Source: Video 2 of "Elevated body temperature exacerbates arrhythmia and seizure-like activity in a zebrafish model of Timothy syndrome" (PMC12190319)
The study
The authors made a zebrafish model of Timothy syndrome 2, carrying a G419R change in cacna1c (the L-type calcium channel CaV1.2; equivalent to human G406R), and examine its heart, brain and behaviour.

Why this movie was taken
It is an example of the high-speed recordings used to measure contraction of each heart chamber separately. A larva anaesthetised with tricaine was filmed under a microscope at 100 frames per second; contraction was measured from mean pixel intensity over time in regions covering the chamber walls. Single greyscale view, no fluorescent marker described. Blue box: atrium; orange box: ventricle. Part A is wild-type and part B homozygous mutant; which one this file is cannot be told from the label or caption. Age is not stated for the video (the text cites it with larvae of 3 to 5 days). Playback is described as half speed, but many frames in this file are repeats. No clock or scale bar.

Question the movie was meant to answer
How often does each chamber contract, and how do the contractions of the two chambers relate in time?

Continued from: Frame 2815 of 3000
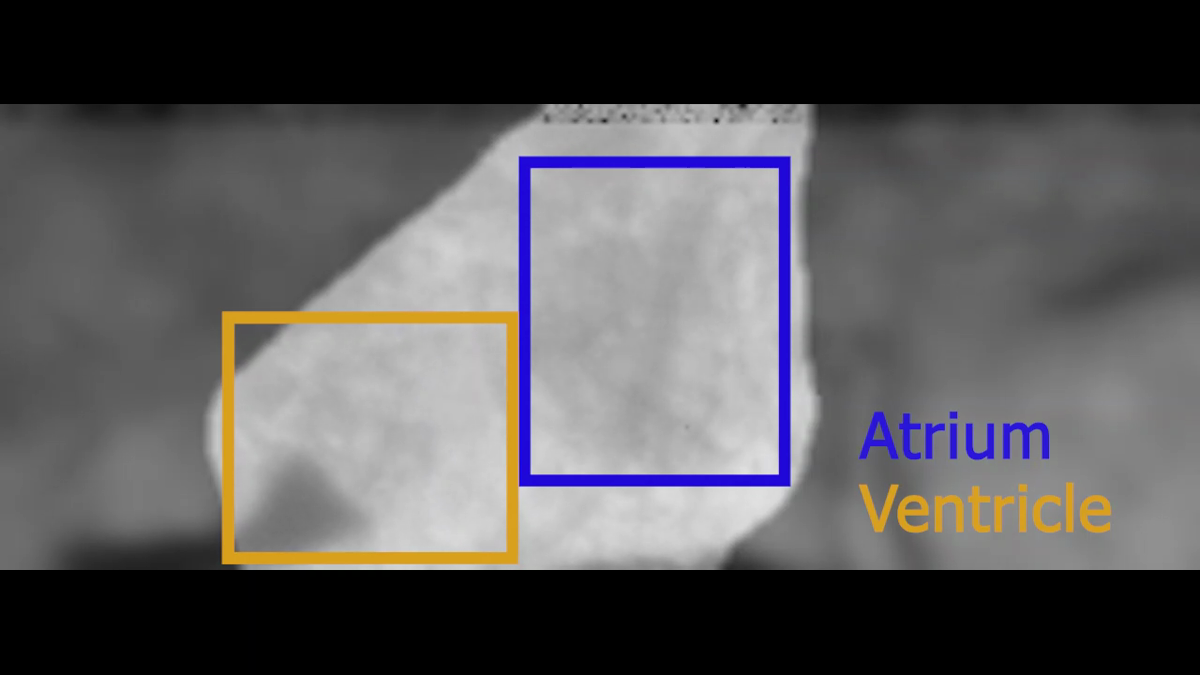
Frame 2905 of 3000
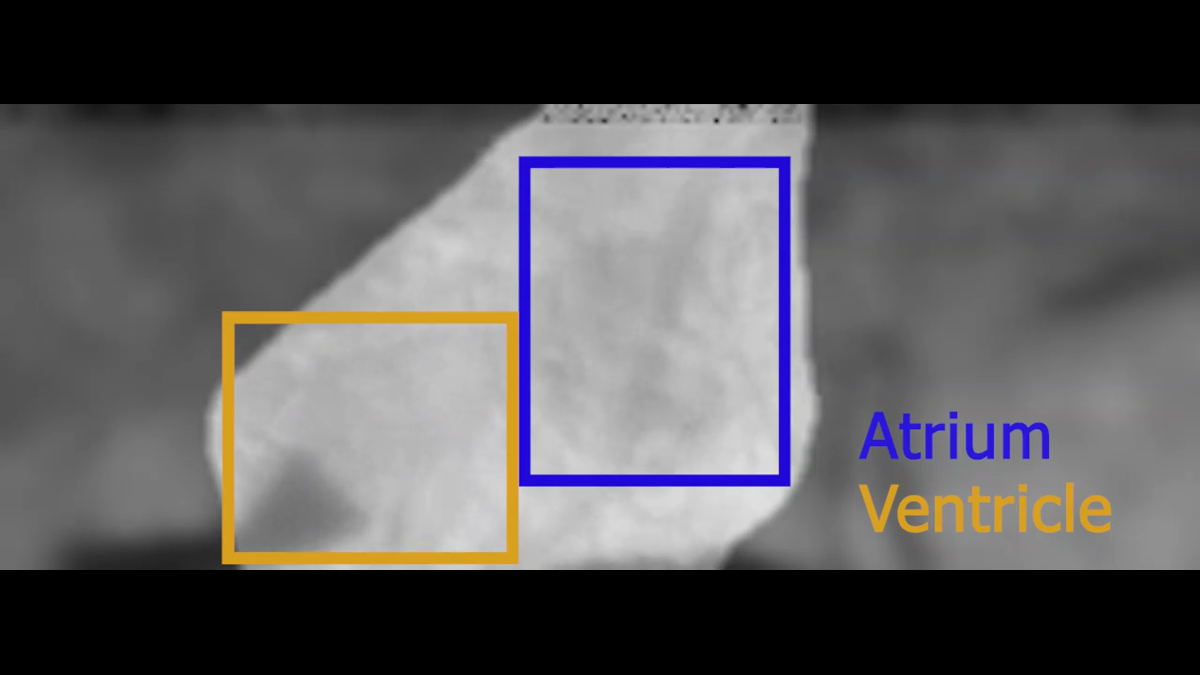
The ventricle fills and ejects once in this cycle, while the atrium shows its second event again soon after the main beat. In that main beat the full atrium shrinks to an oblique wedge and the ventricle turns dark and mottled with the blood it probably receives. The wedge then broadens downward as the ventricle pales, so atrial relaxation again overlaps ejection.

The lower atrium next clears beneath a rounded upper dark area, without renewed ventricular darkening. The chamber then becomes broadly dark within about ten frames and stays filled beside a pale ventricle.

The filled phase outlasts the gap between the two atrial events, so the atrium does not beat at even intervals. It could still be beating twice per ventricular beat, in a long-short pattern. The second event begins when ventricular ejection is nearly over, which fits a non-conducted atrial beat better than ventricular pull. An early atrial impulse is more likely to find the ventricle refractory, and a pause after it would give the ventricle time to recover for the next. Genotype stays undecided from this cycle alone.

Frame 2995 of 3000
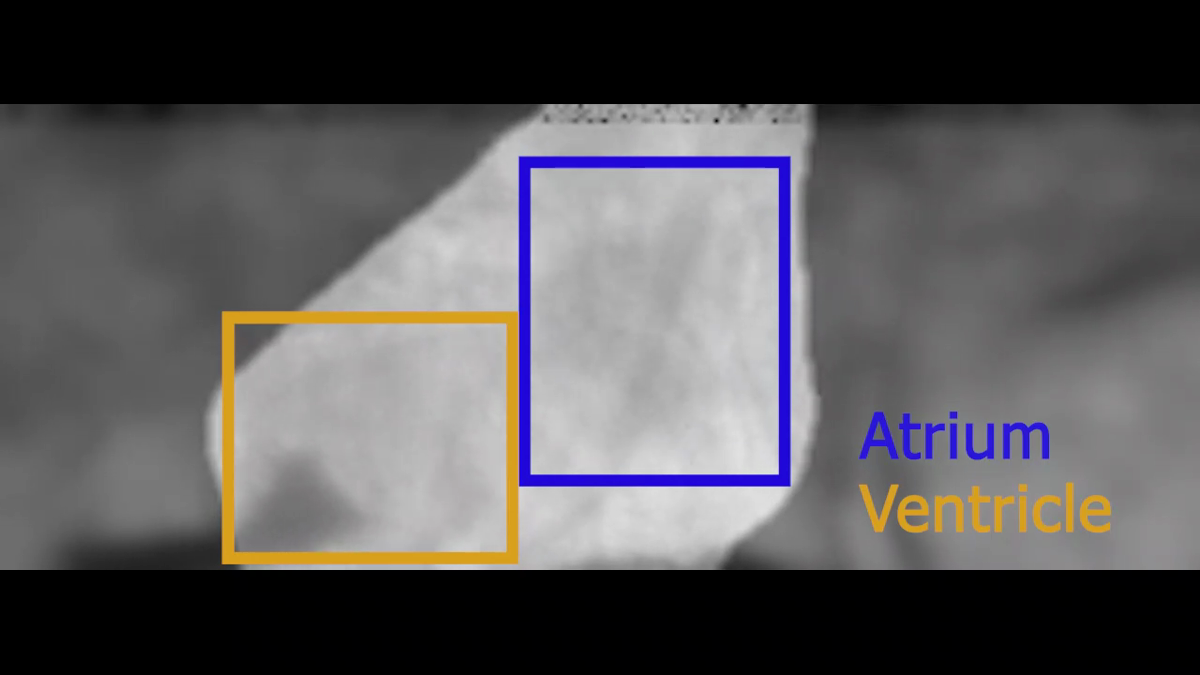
The ventricle fills and ejects once more, and this last full cycle repeats the pattern of the one before, second atrial event included. The full atrium shrinks to a narrow wedge as the ventricle turns dark and mottled. The wedge then broadens downward while the ventricle pales, so atrial relaxation again overlaps ejection. Next the lower atrium clears beneath a rounded upper dark area without fresh ventricular darkening, and the atrium then darkens broadly and stays filled. In the last frames the atrium begins to clear in its lower part and the ventricle dims evenly, so the next main beat is starting.

The second event follows the main one by about 34 frames and comes about 54 before the next, as in earlier cycles. Two atrial contractions per ventricular contraction, unevenly spaced, with the second one blocked, is now the likeliest reading. Its timing after most of the ejection, and the absence of any ventricular response, both favour this over ventricular pull. Such block would fit a ventricle that recovers slowly, as expected with altered CaV1.2, but this file carries no genotype label.

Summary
Each ventricular beat is driven by one atrial contraction, and the atrium then pales a second time that the ventricle does not answer. In the main beat, the full, dark atrium clears over about ten frames while the pale ventricle dims and mottles (frames 1843-1849; 2551-2557). The atrium partly refills as the ventricle pales, so venous filling overlaps ventricular ejection. When the ventricle is about 80% back to rest, the atrium clears again: its lower part becomes as pale as before, its upper part stays darker, and average brightness changes about half as much. The ventricle does not darken. The atrium then recovers quickly and stays full until the next beat. Brightness cannot fully separate blood from wall movement.

This double event is present in all 34 complete cycles, including those where sparse sampling could miss it. The main atrial emptying recurs every 87.9 ± 0.9 file frames. The second begins 34 ± 1 frames after the main one, and the next main one 54 ± 1 frames later.

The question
The movie most likely shows two atrial contractions for each ventricular contraction. The ventricle darkens 35 times in the 3000 frames, every 88 frames without a pause, always together with a main atrial emptying; 34 second atrial palings have no ventricular response. Three findings favour a real, blocked atrial beat. Tissue beside the atrium shifts by the same small amount, in the same direction, at both events. The second comes after most of the ejection, when ventricular pull should be fading. And in the paper's companion heart recording, every ventricular beat follows one atrial beat, 35 file frames apart, and ventricular recovery is not followed by an extra atrial paling. The two atrial intervals here are unequal, so this is not evenly spaced 2:1 block. Brightness does not record excitation, so a mechanical cause is not excluded. An unknown file rate prevents conversion to beats per minute, but if both files were slowed equally, this ventricle beats at about 40% of the companion's rate.

Genotype is not labelled. Because the pair is one wild-type and one mutant, and the companion beats 1:1, this is probably the mutant.

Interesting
First, the ventricle may skip every second atrial beat because it is still refractory. A ventricle contracting only after every other atrial contraction is described in zebrafish with long QT, and prolonged ventricular action potentials sensitise larvae to it (PMC5090966). AV block also occurs in Timothy syndrome patients (PMC8165229). The ventricle here stays dark about 27 frames, against about 15 in the companion, which fits slower recovery. Confidence is moderate for block, lower for its cause; block within the canal would look the same. Voltage or calcium imaging of both chambers would decide.

Second, the short-long atrial rhythm needs explaining. The short interval nearly equals the companion's whole cycle. The second beat could be premature, or the pacemaker could slow after it. Confidence is low; imaging the sinoatrial region would show where each atrial beat starts.

Third, in the second event the lower atrium clears while the upper part does not, and the chamber recovers quickly. Blood may be pushed away from a closed canal and return. Confidence is low to moderate. Tracking red cells through the canal and inflow would test it.

